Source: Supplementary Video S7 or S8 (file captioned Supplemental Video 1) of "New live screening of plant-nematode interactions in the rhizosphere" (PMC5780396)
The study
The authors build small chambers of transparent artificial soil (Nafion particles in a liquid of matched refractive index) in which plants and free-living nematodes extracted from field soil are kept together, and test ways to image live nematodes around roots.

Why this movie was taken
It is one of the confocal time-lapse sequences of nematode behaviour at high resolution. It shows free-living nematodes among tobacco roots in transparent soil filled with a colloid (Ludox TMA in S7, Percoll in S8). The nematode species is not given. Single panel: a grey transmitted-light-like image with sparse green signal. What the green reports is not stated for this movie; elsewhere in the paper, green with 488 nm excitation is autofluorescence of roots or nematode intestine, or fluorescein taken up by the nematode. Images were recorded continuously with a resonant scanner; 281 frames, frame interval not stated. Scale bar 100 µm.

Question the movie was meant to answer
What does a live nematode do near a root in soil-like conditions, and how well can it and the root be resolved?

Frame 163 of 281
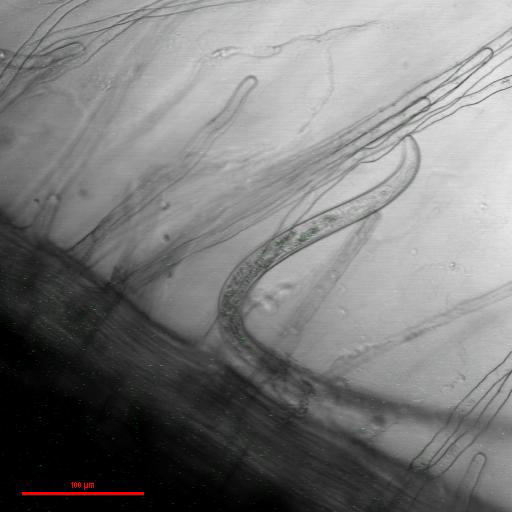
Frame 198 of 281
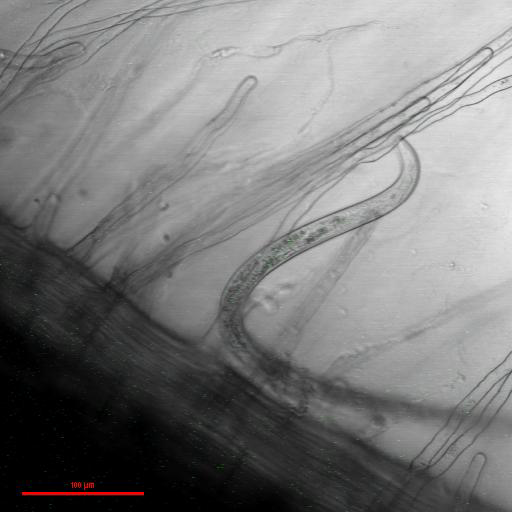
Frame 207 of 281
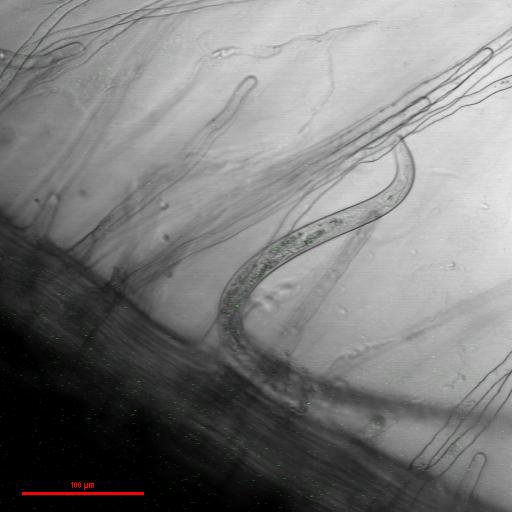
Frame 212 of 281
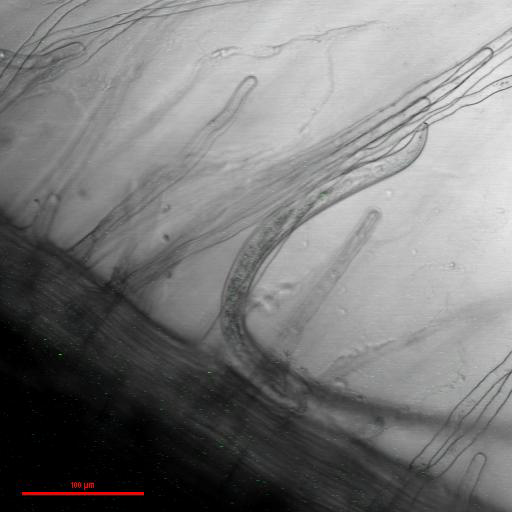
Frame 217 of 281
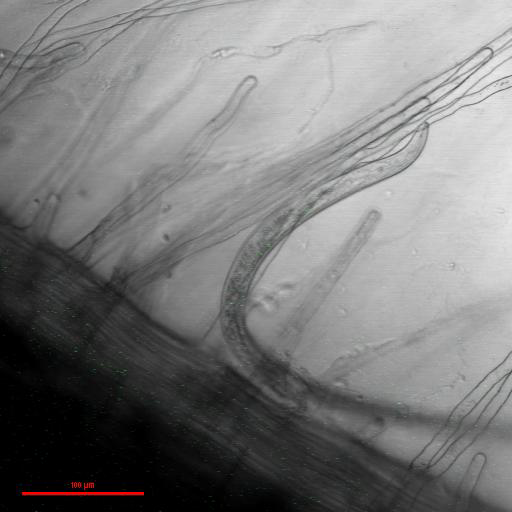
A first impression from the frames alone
The tip stays held at the hair bundle while the body backs away, then comes free in a one-frame sweep. Seen: the tip stays at the bundle edge for about 45 frames. Late in this period (198-209) it is nearly fixed while granules and bulb slide 7-8 µm back and the end curl flattens. Then, between sampled frames 209 and 212 (notes: within one frame), the arm lies against the bundle and the tip has moved about 25 µm along it. Known: at this scale drag dominates, so a sudden move needs a new contraction or release of a constraint. Inference: the tip may have been stuck, wedged or held by its mouthpart on a hair, with the pull-back loading the cuticle until it slipped. This could be a brief attachment or feeding attempt rather than free probing. No penetration or spear thrust is visible, and the bundle does not visibly bend.

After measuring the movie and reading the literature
Worm rests its head on hairs, then sweeps
In one filmed event a soil nematode's head tip stayed at tobacco root hairs while its body shifted back, then swept away within one frame; because the same worm made equally sudden, larger sweeps with its head free, the jump alone does not show that it had been stuck or feeding.

A nematode lies beside a tobacco root and swings its front end against a bundle of root hairs. The first reader saw the tip held while the body backed away, then freed in a one-frame sweep, and suggested sticking, wedging or a feeding attempt. This is one event in one worm.

The tests that would decide it cannot be run: there is no depth stack, no time per frame and no sign of hair injury to read. The cause is therefore untested.

What is seen: the tip meets the bundle at frame 153 and leaves between 209 and 210. It is not held all that time. Until about frame 190 it slides 5-10 µm along the bundle, depending on method, while the bulb behind it moves forward about 12 µm. From 198 to 209 the tip is fixed within about 1 µm, although a template on the neck drifts 2 µm. Only over about 206-209 does the body back off by 7-8 µm, and the tip-to-bulb distance grows about 2 µm, so the head mainly swings about its tip. The sweep, about 28 µm, lies within one frame, with no splice.

Does a sudden sweep need a release? No: 3 of 8 other one-frame steps are larger, 39-44 µm, and two of these start and end away from hairs. This control is limited. The three come from two early bouts, and all five later steps are smaller than the release. The body changes widely at 210, but a released tip could do that too.

The hairs do not move toward the worm. Patch registration, which recovers most of a 0.25 px synthetic shift, finds 0.06 px or less. Single-frame ridge tracking finds up to 0.3 µm away from the worm at 208-209, returning at 210; one site is overlapped by the worm and the other is about 2 SD. This speaks against a strong pull, not against light friction.

Ordinary probing is the best reading (about 70%); wedging or friction remains plausible (about 22%). A feeding attempt is unlikely but untested: frames 241-242 show a knob about 11 µm behind blunt lips, compatible with a short stylet or a tubular mouth cavity, but it is not visible during contact. Two of my earlier arguments, bulb pulsing and a focus swap, are withdrawn because the measurements were misplaced.

The source paper reports searching and feeding in general and shows heads at tobacco roots and hairs, without this event. The nearest other paper opened describes contact-triggered stylet thrusting in a root-knot nematode. Only the measured detail of one event is new.

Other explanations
(1) Passive wedging or friction at the outer hair, then slip (about 22%). For: tip pinned during about 8 µm of retraction, release right after, tip 4-5 µm past the hair line in projection. Against: no hair shift toward the worm, tip-to-bulb distance grows only about 2 µm, two or three frames of pull. (2) Mouthpart attachment or attempted feeding (about 5%). For: at 241-242 a dark knob sits about 11 µm behind blunt lips with a thin line ahead and a bulb mark about 54 µm back, compatible with a short stylet or a tubular mouth cavity. Against: no thrust or hair response seen, but the knob is not visible during contact, so this is not a real test. (3) Tip passing above or below the hairs without touching: fits explanation 1, untested. (4) Dropped frames or edit (about 3%): no duplicates, static control unchanged; uneven frame spacing cannot be excluded.

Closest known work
Nearest opened: PMC5780396, the source; same preparation, reports searching and feeding in general, no tracking of head contact. What is left as new is only the measured detail of this one event. PMC13685373 (opened, passages): root border cells or cellulose trigger stylet thrusting in Meloidogyne graminicola; contact leads to mouthpart activity, but other species and no head hold or sweep. PMC11206008 (opened, passages): aphelenchids as fungal- or root-hair-feeders with delicate stylets and valvate bulbs; bears only on possible identity. PMC5697168 (opened, passages): feeding-site anatomy, no such event. PMC6921579, PMC7556481: openings only.

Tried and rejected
CORRECTED after checking: the 'bulb' tracks in checks were centred about 9 px off the dark dot, on the body edge. A re-track in a check found the dot only at about 178-207 (it jumped to the body edge before 180 and at 208-209), so dot positions outside that range are read by eye; they agree with the earlier numbers. WITHDRAWN: the valve-contrast series as evidence against bulb pulsing (wrong target); the head/arm sharpness swap as evidence of depth (at 210 the arm left its fixed box and the tip detector failed). Splice or duplicated frames at 210: none. Gut tracks from frame 210 on are invalid, and the mark at (245,300) is probably static. Knob-to-lip distance as a thrust measure was dropped because tilt changes it. Body-box differences include background and only show that change is widespread.

